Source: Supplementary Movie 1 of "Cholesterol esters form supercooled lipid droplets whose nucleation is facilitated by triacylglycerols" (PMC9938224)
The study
The authors ask how two storage lipids, triacylglycerol (TG) and cholesteryl ester (CE), form droplets. They use oil-in-buffer emulsions, model membranes, simulations and cultured cells. In bulk, triolein (the TG used) melts at about 4 °C and cholesteryl oleate (the CE used) at about 44 °C.

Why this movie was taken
It belongs to test-tube experiments on the physical state of the droplets; there are no cells. It is identified from the file order and the supplement's description as the TG emulsion; a companion movie films CE. No label in the frames confirms which oil is shown. Emulsions were made by vortexing and sonicating oil in aqueous buffer. A spectrophotometer cuvette served as the chamber, where droplets rise towards the water-air interface. Single-panel greyscale brightfield, no fluorescent marker; the round objects are oil droplets. Playback is three times faster than real time. No clock or scale bar is printed; the temperature during filming is not stated.

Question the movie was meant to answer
How do droplets of this oil behave at the water-air interface, and what do they look like there?

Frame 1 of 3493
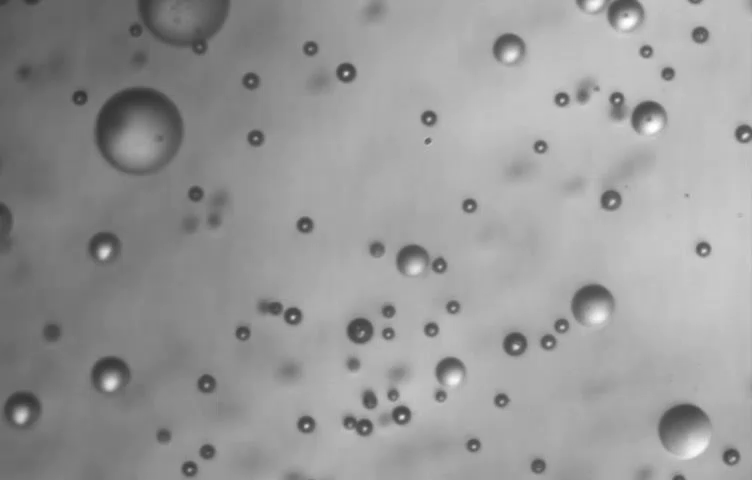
The system is a bare version of a lipid droplet core: neutral oil, probably triolein, dispersed in buffer with no cell around it. In cells, a phospholipid monolayer and proteins coat this oil. The background mentions only oil and buffer here, so the oil-water interface is probably uncoated. Triolein's bulky, kinked oleoyl chains pack poorly, which keeps it liquid above about 4 °C. Interfacial tension should pull such a liquid into spheres, and its low density should make it rise, larger drops fastest. At the water-air interface, the test is whether droplets flow, fuse and spread, as a liquid can, or keep their shape, as a solid would. That bears on whether a storage lipid can form and remodel droplets in a cell.

For now the emulsion is dispersed and polydisperse, as expected after vortexing and sonication. The droplets have smooth, round outlines and bright lens-like centres, with no facets or obvious grains, which fits fluid oil. Shape alone does not prove it, because oil that solidified after becoming spherical could stay round. Many droplets are separate; some sit close together or overlap in projection, without visible merging. Blurred droplets lie at other depths, so a single frame cannot show which, if any, have reached the interface, or whether they are rising.

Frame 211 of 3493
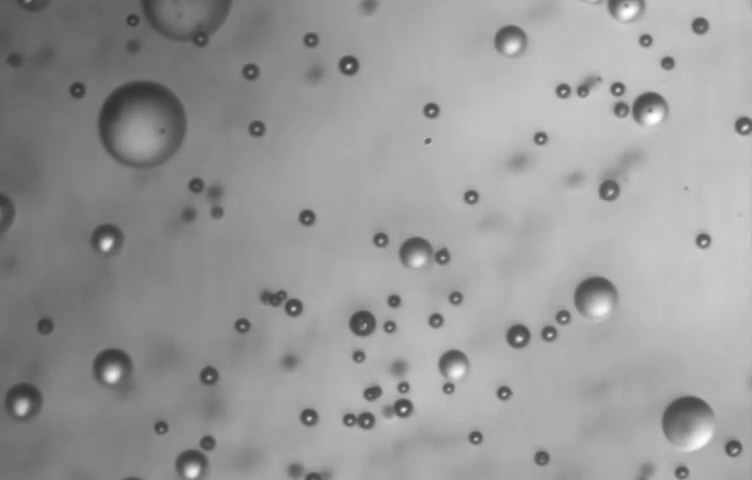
At least one small oil droplet probably breaks through the water-air interface and spreads, while the emulsion drifts and more oil reaches the layer in focus. Between frames 13 and 19, a compact droplet near the field edge is replaced in place by a smooth disc about twice as wide, which then keeps its outline. No larger drop is seen approaching, and the small droplet beside it stays separate. A sphere could widen this fast by flattening once the water film above it ruptures, which would need oil that flows. The opening step itself is unseen and this is a single case, so fusion with a hidden drop remains possible.

Elsewhere, large and small droplets, sharp or blurred, move in nearly the same direction by similar distances. Free buoyant rise should make large drops far faster, so this shared drift is probably slow movement of the interface and the buffer below it, or of the sample, rather than creaming. Several small droplets sharpen from blurs, so they are changing depth relative to the focal plane. That fits oil rising toward the interface, though the frames do not show which way is up.

Most droplets keep their size and round outline, and close neighbours stay distinct, including a small pair that changes its relative alignment. A thin buffer film may still separate them.

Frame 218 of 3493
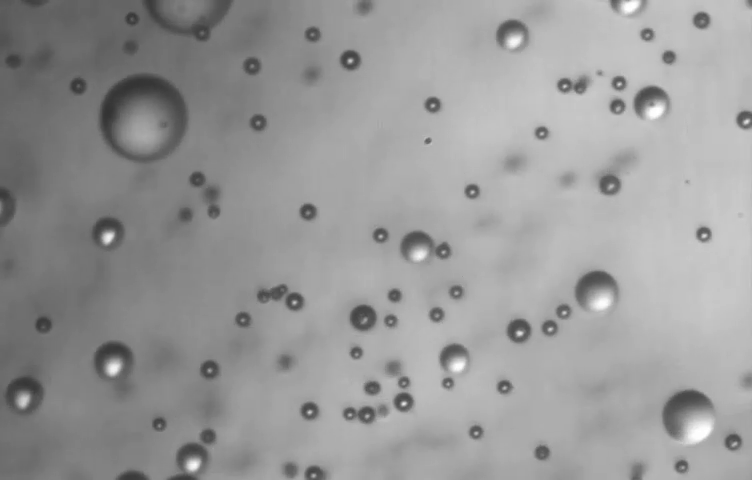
The emulsion is jolted: the layer in focus jumps abruptly, and deeper oil does not follow at once. The sharply focused droplets, from the smallest to the largest, shift together almost uniformly across the field in six frames or fewer, far faster than the slow drift before. Many blurred droplets instead slip sideways, with little or even slightly opposite motion, and a few small sharper ones move by intermediate amounts, probably at intermediate depth. A sudden disturbance, such as a knock to the cuvette or a large drop spreading beyond the field, could move the surface layer first and leave the buffer beneath lagging. Steady convection or evaporation would not explain such a step. The intermediate motion makes depth, rather than size, the likely cause of the different paths, although the focused layer is not itself shown to be the interface.

The relative slip also changes which droplets overlap: one small pair now looks almost like a single droplet, while another small droplet draws away from a larger neighbour. Crossing in projection explains the pair as well as fusion would. No droplet in view clearly opens or coalesces during the jolt, so the water films above and between them survive it.

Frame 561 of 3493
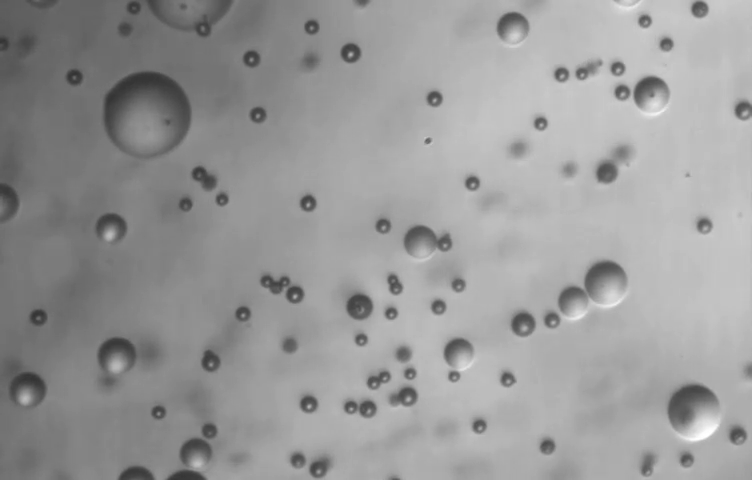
One small oil droplet probably breaks through the water-air interface here and spreads into a shallow lens. Between frames 295 and 301 its dark-rimmed, spot-centred image is replaced, at nearly the same place, by a smoothly shaded disc about 1.8 times as wide. The large lens-like neighbour is pushed aside at the same moment. The disc then holds its size. If volume is conserved, a sphere can widen this much only by flattening; once the water film above it drains and ruptures, surface forces could do this quickly, and it would require oil that flows. The abruptness and the outward push argue against a larger drop simply drifting into view. Fusion with a hidden drop remains possible because the opening step falls between the frames compared.

The replacement noted earlier at the field edge looks the same. Older, wider discs also lose their bright centres over frames 240–300 without widening; this is probably a focus change, so width, not shading, is the evidence of opening.

The new disc lies against the larger neighbour without merging, so a water film may still separate them. An overlapped small pair separates again, showing that it had only crossed in projection. Most other small droplets stay compact and drift together, so spreading is sporadic, probably limited by film rupture.

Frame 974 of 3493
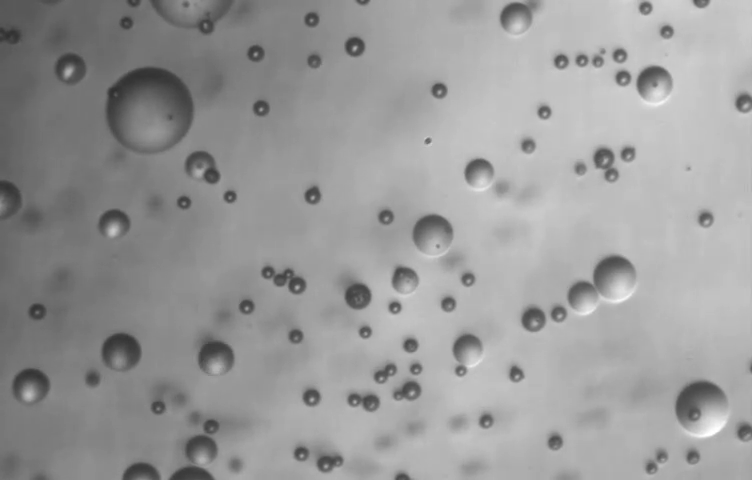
At least five separate small oil droplets probably break through into the water-air interface and flatten into lenses over this interval, near frames 685, 829, 847, 919 and 973. Each is replaced, in place and within six frames, by a smooth disc about twice as wide that then stays round and stable. Two of them open out of touching pairs, and the partner stays compact, overlapping the new lens; it is probably still submerged behind its own water film. This repetition, with no larger drop seen arriving, makes the arrival explanation less likely. The staggered timing fits each water film draining and rupturing independently.

Coalescence also appears, probably for the first time. Between frames 727 and 733, a lens touching a small droplet becomes one wider, round disc centred toward the lost neighbour. Rounding up after merging requires oil that flows, strong support for a liquid, as expected of triolein above 4 °C. The merging itself is unseen. A small dark spot appears inside the merged lens and stays; it may be trapped film water or a particle the droplet carried.

Blurred droplets sharpen, including one beneath a large lens, so oil is probably still rising to the interface. Contact alone does not ensure fusion: one pair of neighbouring lenses stays distinct, so some barrier, probably a thin water film, persists.

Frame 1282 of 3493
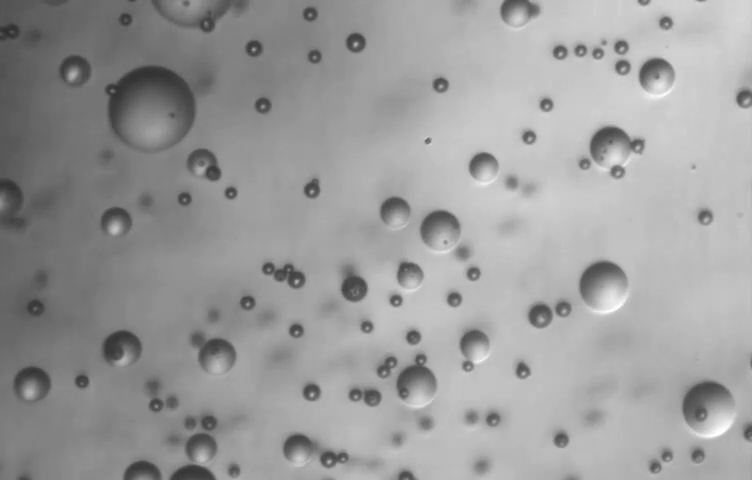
The floating oil lenses now clearly behave as a liquid. Between frames 1009 and 1015, the touching lenses that had stayed distinct become one round disc centred between them. Its width, about 1.1 times that of the larger lens, is close to what pooling their volumes at constant lens shape predicts, so their barrier, probably a thin water film, only delayed fusion. The bridge between them is not seen, but rounding into one disc requires flow.

Four more compact droplets open in place into discs, at different times and each within six frames. Each roughly doubles in width, whatever its starting size. That constancy suggests that the balance of air-water, oil-water and oil-air tensions sets the lens angle, with most of the oil stopping as a partially wetting lens. A film one molecule thick around the lens would be invisible here and cannot be excluded.

The two largest openings, near frames 1147 and 1189, shove many neighbouring droplets outward, more strongly nearby than far away. The oil therefore spreads suddenly and drives the surface layer, rather than simply coming into focus.

Small droplets touching a new lens remain intact, and another sharpens beneath an older lens without fusing. These are probably still submerged, with a water film separating them from the lens.

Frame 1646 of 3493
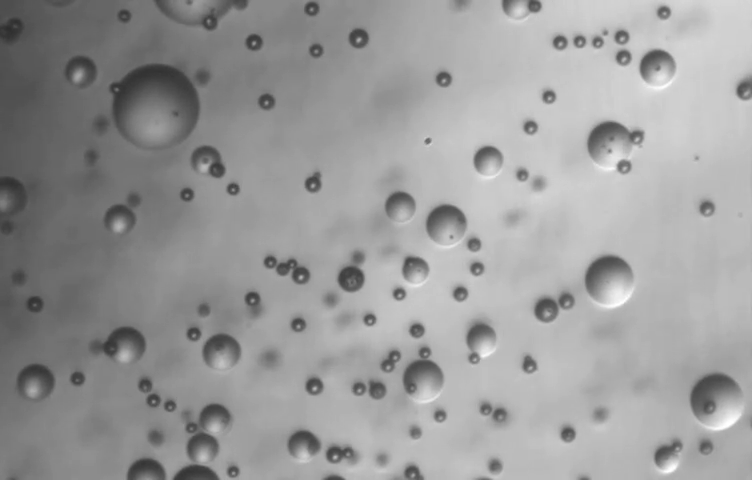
The oil is still fusing into lenses at the surface, and one merger suggests how coalescence can follow spreading. Between frames 1411 and 1417, a small droplet just clear of a large lens disappears. The lens widens by just under a tenth and its centre shifts toward the lost neighbour, roughly as expected from adding that droplet's volume. The droplet probably broke through, doubled in width, and so reached the lens and fused. These steps are unseen, so direct fusion below the surface remains possible.

Two other small droplets open in place into lenses about twice as wide. One lies against an older lens but stays distinct, so contact again does not ensure prompt fusion.

Several blurred droplets sharpen as oil keeps rising. One droplet overlapping a lens slides toward its rim, which supports its being separate and submerged; buoyancy may be guiding it outward along the lens's curved underside.

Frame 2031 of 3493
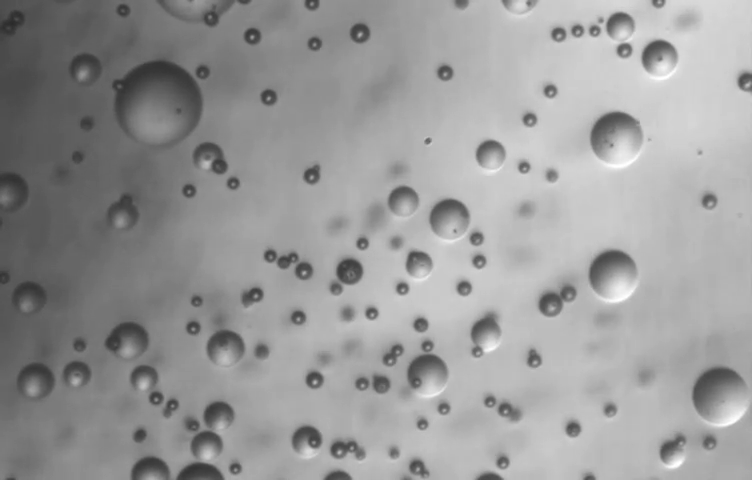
The oil lenses are now growing by absorbing droplets that touch or lie beneath them, as a liquid can. One lens loses its two rim droplets at separate times, the first between frames 1651 and 1657 and the second between 1909 and 1915, and widens each time while staying round. Its total gain, a little under a fifth, is slightly above the roughly 15% expected from pooling their volumes at constant lens shape. Another lens, at the field edge, loses a rim droplet near frame 1765.

A larger lens loses a droplet lying well inside its outline between frames 1849 and 1855 and widens by about 5%, again near the pooling prediction. Because that droplet probably sat beneath the lens, it likely fused directly through the oil-water face once the water film ruptured, without first spreading on open surface. This adds a route to the spread-then-fuse sequence proposed earlier, although neither rupture is seen. Tiny specks remain where it vanished, perhaps film water caught in the oil.

At least four other droplets open in place into lenses about twice as wide, all between frames 1839 and 1967. Many neighbours remain compact, and some overlapping droplets persist, so film lifetimes vary widely. Blurred droplets still sharpen, suggesting that rising oil continues to supply the surface.

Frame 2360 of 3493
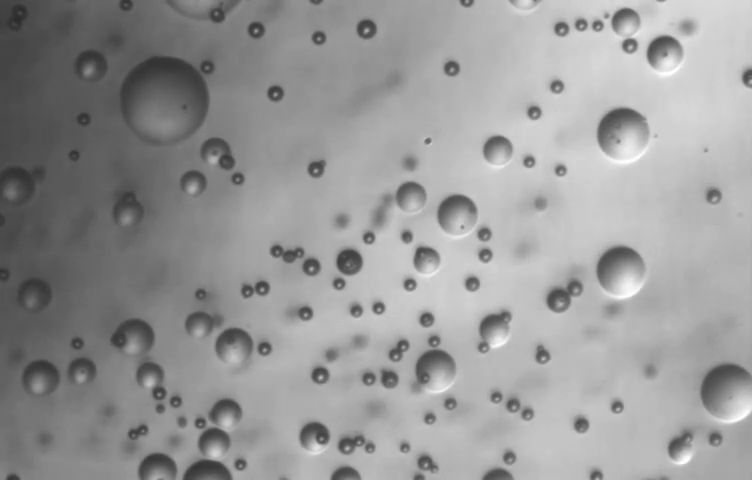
Oil is reaching the focused layer faster than it opens there over this interval, so compact droplets are accumulating among the lenses. At least five blurred droplets sharpen, one ending at a lens rim, yet only two clearly open in place: one between frames 2195 and 2250, the other between 2305 and 2360. Each roughly doubles in width, again consistent with a lens angle set by surface tensions.

The largest lens loses a tiny rim droplet between frames 2086 and 2141, with no measurable widening. Pooling that volume should add well under 1% to its width, so fusion is likely, though its rupture is unseen.

Other contacts prove durable: several lenses keep droplets overlapping them or at their rims throughout. Once fusion starts, liquid oil should round up quickly, so the slow step is probably drainage and random rupture of the intervening water film. An overlapping pair also separates into two intact droplets, so it had only crossed in projection or been held apart by such a film.

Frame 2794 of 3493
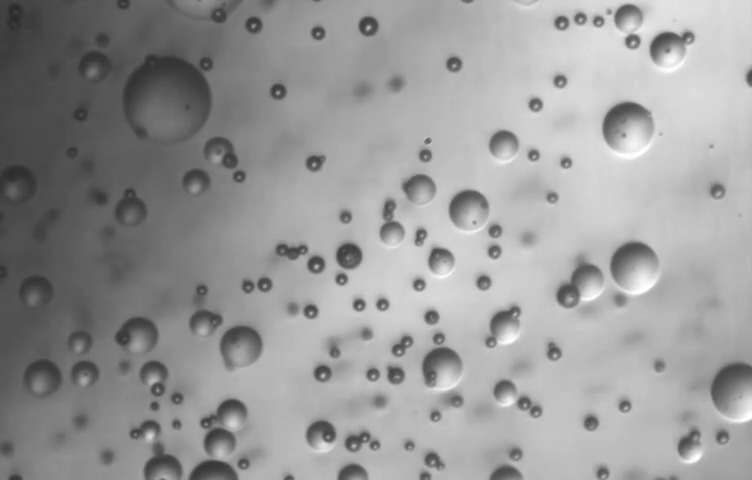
The oil is opening at the surface more often than in the last interval: at least five compact droplets become lenses about twice as wide, staggered between frames 2360 and 2722. In one touching pair, the smaller droplet opens while its larger partner stays compact beside the new lens. Size alone therefore does not decide when a film fails, which fits chance rupture. As another lens opens by frame 2432, nearby droplets and lenses on one side shift farther than distant ones, probably pushed by the sudden spreading, though background drift contributes.

The clearest merger supports the spread-then-fuse route. Between frames 2649 and 2722, a droplet separated from a lens by a narrow gap disappears, and the lens widens about 13%, near the volume-pooling prediction. Doubling in width would have carried the droplet across that gap, though the bridge is unseen.

Blurred droplets still sharpen, several at lens rims including the largest lens's, so rising oil continues to replenish the compact population.

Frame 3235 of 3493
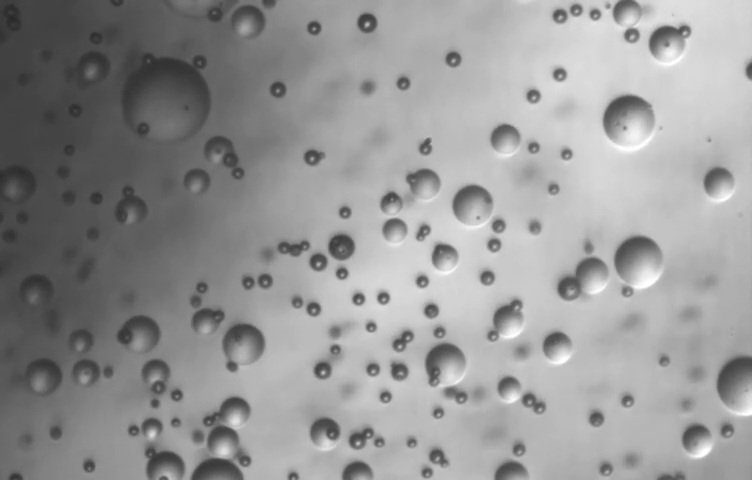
The oil keeps opening and merging at the surface as a liquid would. Three widely separated sites, two single droplets and one close pair, become smooth lenses between frames 2917 and 2941. The single droplets roughly double in width. No jolt of the focused layer accompanies this cluster, and the distance between sites argues against one opening directly triggering the next, so it is probably chance.

A small lens loses its rim droplet between frames 2797 and 2803 and stays round while widening by roughly a quarter, about what pooling the two volumes predicts.

The pairs show that film failure is local. Both members of the pair above disappear into one round lens, so they probably fused. In another pair, one droplet opens between frames 3145 and 3151, but its partner stays compact, overlapping the new lens through frame 3235, probably submerged behind its own water film.

Around frames 3199–3223 the focused droplets rock back and forth while the blurred, deeper ones move the opposite way, as after a knock to the chamber. No clear opening or merger accompanies it, so the intact films withstand moderate shaking.

Several blurred droplets sharpen, including one beneath the largest lens, so rising oil still replenishes the compact population.

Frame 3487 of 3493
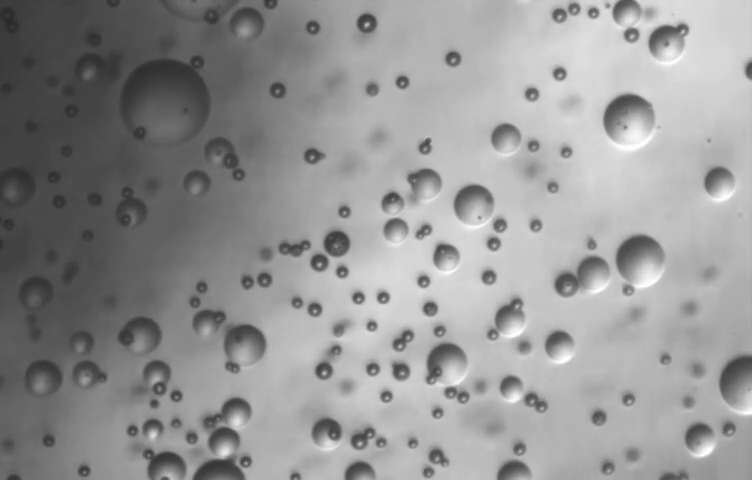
The oil film-failure rate is low at the end of the movie: no compact droplet clearly opens into a new lens, and only one loss stands out. The largest lens loses one of its two upper rim droplets between frames 3259 and 3265, while the other rim droplet and the one inside its outline persist. The lens stays round with no clear widening, as expected when pooling that volume should add under 1% to its width. Fusion is likely, though its rupture is unseen.

Rising oil still arrives. Several blurred droplets sharpen, including one that settles beside a small droplet below a lens, and another droplet drifts up to a lens rim without fusing. A large compact droplet shifts relative to its neighbours, which fits its being submerged.

Over the whole movie, flattening, merging and rounding indicate liquid oil, as expected of triolein above 4 °C. The lenses stay smooth throughout, without internal rings or crystals. The many lasting contacts suggest that water films, rather than stiffness of the oil, limit fusion.

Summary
Neutral oil, probably triolein, is dispersed in buffer as droplets that interfacial tension keeps round. Buoyancy probably brings new droplets to the layer in focus throughout, so sharp compact droplets roughly double in number. The layer drifts slowly and is jolted three times (211–217, about 2600–2625 and 3199–3223), when deeper droplets lag or move oppositely. At the focused layer, probably the water-air interface, small compact droplets open in place into smooth lenses about twice as wide, first at frames 13–19, then sporadically until 3145–3151, more than twenty times in all. Each opening is complete within six frames and probably follows drainage and rupture of the water film above the droplet. Some openings push neighbours outward.

Lenses also merge and become round again. Two touching lenses become one at 1009–1015; others take in rim or underlying droplets (727–733, 1651–1657, 1849–1855, 1909–1915, 2797–2803), and one takes in a droplet across a narrow gap (2701–2707). Width gains are close to those predicted from pooled volumes at constant lens shape. Many contacts nevertheless persist, so film rupture probably sets the pace. By frame 3487 lenses are more numerous than at the start, but compact droplets remain abundant because oil keeps arriving. Filming speed is not given, so these times cannot be converted to seconds.

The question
The movie answers this well for behaviour and appearance. The droplets act as a liquid: they flatten into smooth, round lenses, fuse, and regain a circular outline. Frames 295–301 show a clear opening, 1009–1015 the clearest lens-lens fusion, and 2701–2707 a merger consistent with spreading followed by fusion. No facets, rings or rigid aggregates appear, matching the supplement's description of TG droplets that "explode and wet the water-air interface with no particular feature". Droplets that remain separate are probably held apart by water films. Rupture and bridging are not resolved. The frames confirm neither the temperature nor the interface position, although drifting, recentring lenses argue against oil pinned to glass.

The CE companion movie changes what this result means. CE lenses there also spread and fuse, but many carry concentric rings, and in a third movie a CE lens turns into a dark, branched crystal after touching a seed. Flow at the interface therefore does not by itself distinguish the two oils; smooth lenses without rings do. CE that flows below its 44 °C melting point would have to be supercooled, but the filming temperature is unknown.

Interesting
1. Opening roughly doubles droplet width (about 1.8 to 2.3 times) regardless of starting size. Surface tensions may fix the lens angle, giving partial wetting, perhaps with an invisible molecular film around each lens. I am moderately confident. Side-view imaging and tensiometry could test this; adding phospholipid should change the ratio.

2. Film lifetime varies widely and size alone does not decide it. One large compact droplet left of centre survives from frame 1 to 3487 while many smaller ones open. None of the three jolts is promptly followed by an opening, so shaking is not an obvious trigger. Film rupture may be random, or this droplet may lie deeper or carry a stabilising contaminant. I am confident of the variability, but not its cause. In other work, fluorocarbon droplets took seconds to coalesce with their bulk oil through water, faster in salt, and not at all at pH 11 [PMC11140758], so varying salt and pH here would test the role of surface charge. In cells, coats of phospholipid and protein could similarly control fusion of liquid droplets.

3. Small dark spots persist inside some lenses, including the largest from frame 1 to 3487. Several first become visible at the moment of an opening or merger (near 733, 1189 and 1855) and then travel with the lens. That suggests water caught as the film breaks, or particles carried in by the droplet. I am unsure which. A water-soluble dye, depth sections and filtered oil could identify them.

